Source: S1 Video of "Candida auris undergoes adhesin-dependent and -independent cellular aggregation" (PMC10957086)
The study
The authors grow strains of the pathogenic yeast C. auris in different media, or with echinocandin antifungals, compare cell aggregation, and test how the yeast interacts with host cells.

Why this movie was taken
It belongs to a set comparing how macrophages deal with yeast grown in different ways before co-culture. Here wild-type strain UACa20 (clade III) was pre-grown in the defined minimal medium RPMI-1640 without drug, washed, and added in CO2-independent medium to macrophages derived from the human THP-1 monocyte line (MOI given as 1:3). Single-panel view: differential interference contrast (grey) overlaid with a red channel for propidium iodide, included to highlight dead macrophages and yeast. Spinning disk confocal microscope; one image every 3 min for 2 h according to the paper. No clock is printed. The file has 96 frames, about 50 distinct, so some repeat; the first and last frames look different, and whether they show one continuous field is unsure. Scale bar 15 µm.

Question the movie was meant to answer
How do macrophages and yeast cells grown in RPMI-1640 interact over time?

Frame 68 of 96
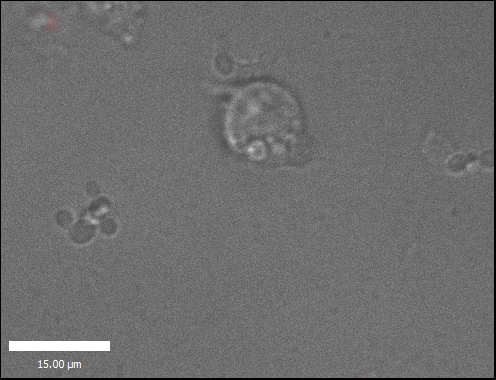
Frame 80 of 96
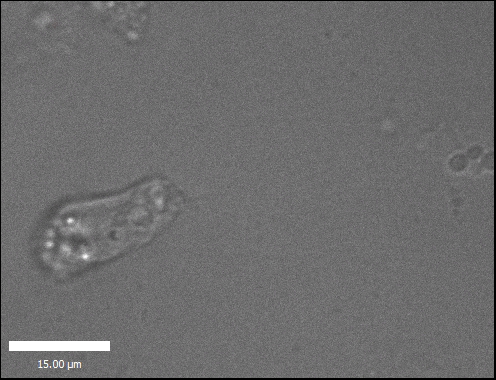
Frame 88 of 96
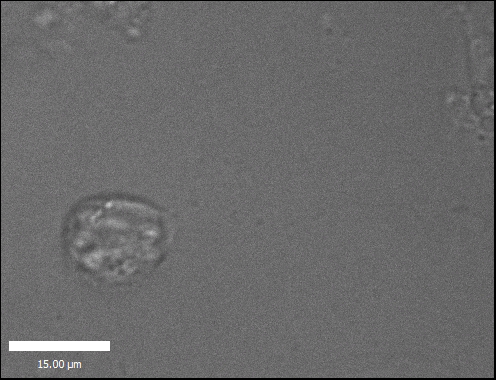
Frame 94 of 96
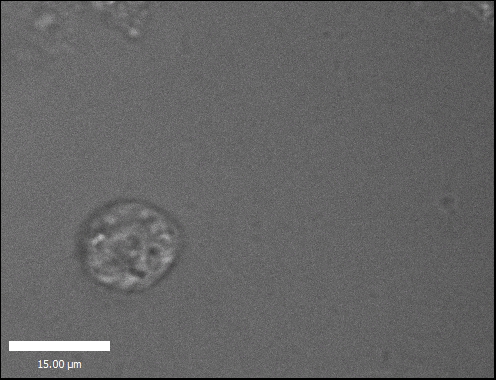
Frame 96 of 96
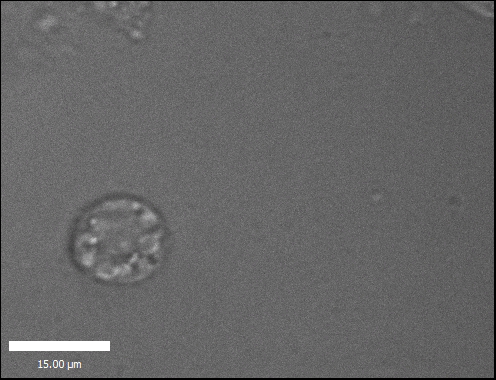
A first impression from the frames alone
Capture by a far-reaching thin veil that takes the yeast cluster apart before the cell body arrives. Seen: the macrophage puts out a thin sheet toward the group at frame 77. At frame 79 a faint veil reaches roughly 10-12 µm beyond the dense cell body. Several yeasts have been displaced into a row leading back to the body, and one very bright, refractile cell lies at the veil's far margin. One or two images later the whole body covers the site and no yeast of the group is visible outside. Inference: the macrophage seems to reach, pull and disassemble, instead of moving a phagocytic cup over an intact cluster. The bright cell was probably lifted or tilted out of the focal plane by traction. For a study of aggregation this matters, because the veil's force was enough to break this loose cluster; a strongly adherent aggregate might resist. The sheet faced the group before contact and the advance was much faster than the earlier probing, so directed pursuit is possible.

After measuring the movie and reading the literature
Immune cell reaches out, then engulfs yeast group
In one event, a human macrophage spread a thin sheet about 10 µm ahead of its body over a small yeast group and covered the site by the next image; whether the sheet pulled the group apart cannot be told from the single image in between.

The test that would decide the claim, following each yeast in 3D every few seconds, cannot be run here. The stage in which the group is said to come apart is one image, because frames 78 and 79 are identical.

What is seen holds. At frame 77 a faint sheet about 6 µm long faces the intact yeast group, its tip about 6 µm away. At frame 79 a fan with fine fibres reaches 10-11 µm past the dense body. Both stand above blank-area noise and above the same places earlier. In the next image the body lies on the site and no yeast is left outside. The veil is an advancing front, not a remnant.

The pulling is not shown, and one measurement speaks against it. The bright cell is about 10 µm from the old group centre and farther from the macrophage than the group had been. It was pushed or rolled outward, or it settled from the medium, as a bright yeast did near another group at frame 2. The other objects lie on average 3 µm nearer the macrophage, but small ones may be granules, and the two larger yeasts need have moved only 0.6-3 µm.

By eye I counted six encounters with small groups in S1, S2 and S5. A thin process or edge was at or ahead of contact in about four or five. A veil of 10 µm was measured in one; possible break-up was seen in one, plus one ambiguous case in S5, and clear break-up in none. In S2 a chain turns bright and shifts on contact but still lies in a row. In S3 and S4 large masses persist, but veil contact on them was not compared.

Pursuit and acceleration are untested. The macrophage moves 12.7 and 9.2 µm per image against at most 7.8 earlier. Yet Fig 9's labels, matched by eye to S3 and S4, imply longer gaps after image 40, where this event begins. S1 having that schedule is an inference, and my own clock tests did not settle it.

The paper reports engulfment without complications and, in the passages read, not the mode. The nearest paper opened shows lamellipodia lifting bound bacteria before engulfment. This is best read as ordinary leading-edge uptake, here of small C. auris groups, at about 0.75; disassembly by traction is left at about 0.15. Cause and force remain untested.

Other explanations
1) Reach, pull and disassemble by traction (first reader), about 0.15. For: the two larger yeasts and the group mean lie nearer the macrophage; S5 frames 14-21 leave a yeast pair outside after tip contact (ambiguous). Against: 0 of 6 encounters show it clearly; bright cell outward; nearest-position matching allows shifts of only 0.6-3 µm for the two larger yeasts, and the farthest pairing up to 9.5 µm, so matching does not decide.
2) Body arrives first and pushes yeasts aside, about 0.07. The veil is ahead of the body in both images, but an earlier body visit between images is not excluded.
3) Retraction remnant or focus/splice artefact, about 0.03. The body advances through the veil; debris at upper left stays in place.
Detail, separate from the above: the bright cell is a newcomer from the medium, about 0.35. For: new yeasts appear elsewhere, one bright at frame 2. Against: contacted S2 cells also turn bright.
Directed pursuit / acceleration: untested. Fig 9 labels matched by eye to S3/S4 give about 3.65 min per distinct image to image 40, then means of about 7 min (40-45) and 20 min (45-50). The event starts at image 40. A shared schedule in S1 is an inference; my texture and correlation clock did not support or refute it.

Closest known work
Nearest opened: PMC3791455 (passages): macrophage filopodia hold surface-bound E. coli, a lamellipodium is pushed under, lifts them, and a cup follows. Same: thin process ahead of the body handling bound microbes before engulfment. Differs: single bacteria, second-scale imaging, mechanism tested. It also cites Kress 2007 for filopodia acting as tentacles that pull.
PMC9589029 (passages): uptake kinetics for several fungi; no cluster break-up in the passages read.
Not opened, search openings only: PMC8053999 (macrophages fold Candida hyphae, actomyosin involved), PMC3305454 and PMC4238376 (stages of Candida uptake by video), PMC11596049 (bead clusters engulfed together). PMC1913848 (Kress) unavailable.
Left as new: only that sheet-led uptake is seen on small C. auris groups; the break-up is not established.

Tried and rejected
Cannot be run on this file: yeast identity tracking through the event, force, 3D position, and loose against adherent clusters under the same contact. Tried: texture area and frame-to-frame correlation as a clock for interval changes, mixed across movies and not used; half-maximum width of the bright cell, implausible and discarded; nearest-position matching, ambiguous; automatic macrophage outline, failed at two images, event steps compared with the pictures by eye. Kress 2007 not readable. Encounter counts are by eye from single frames, without a blind second count.

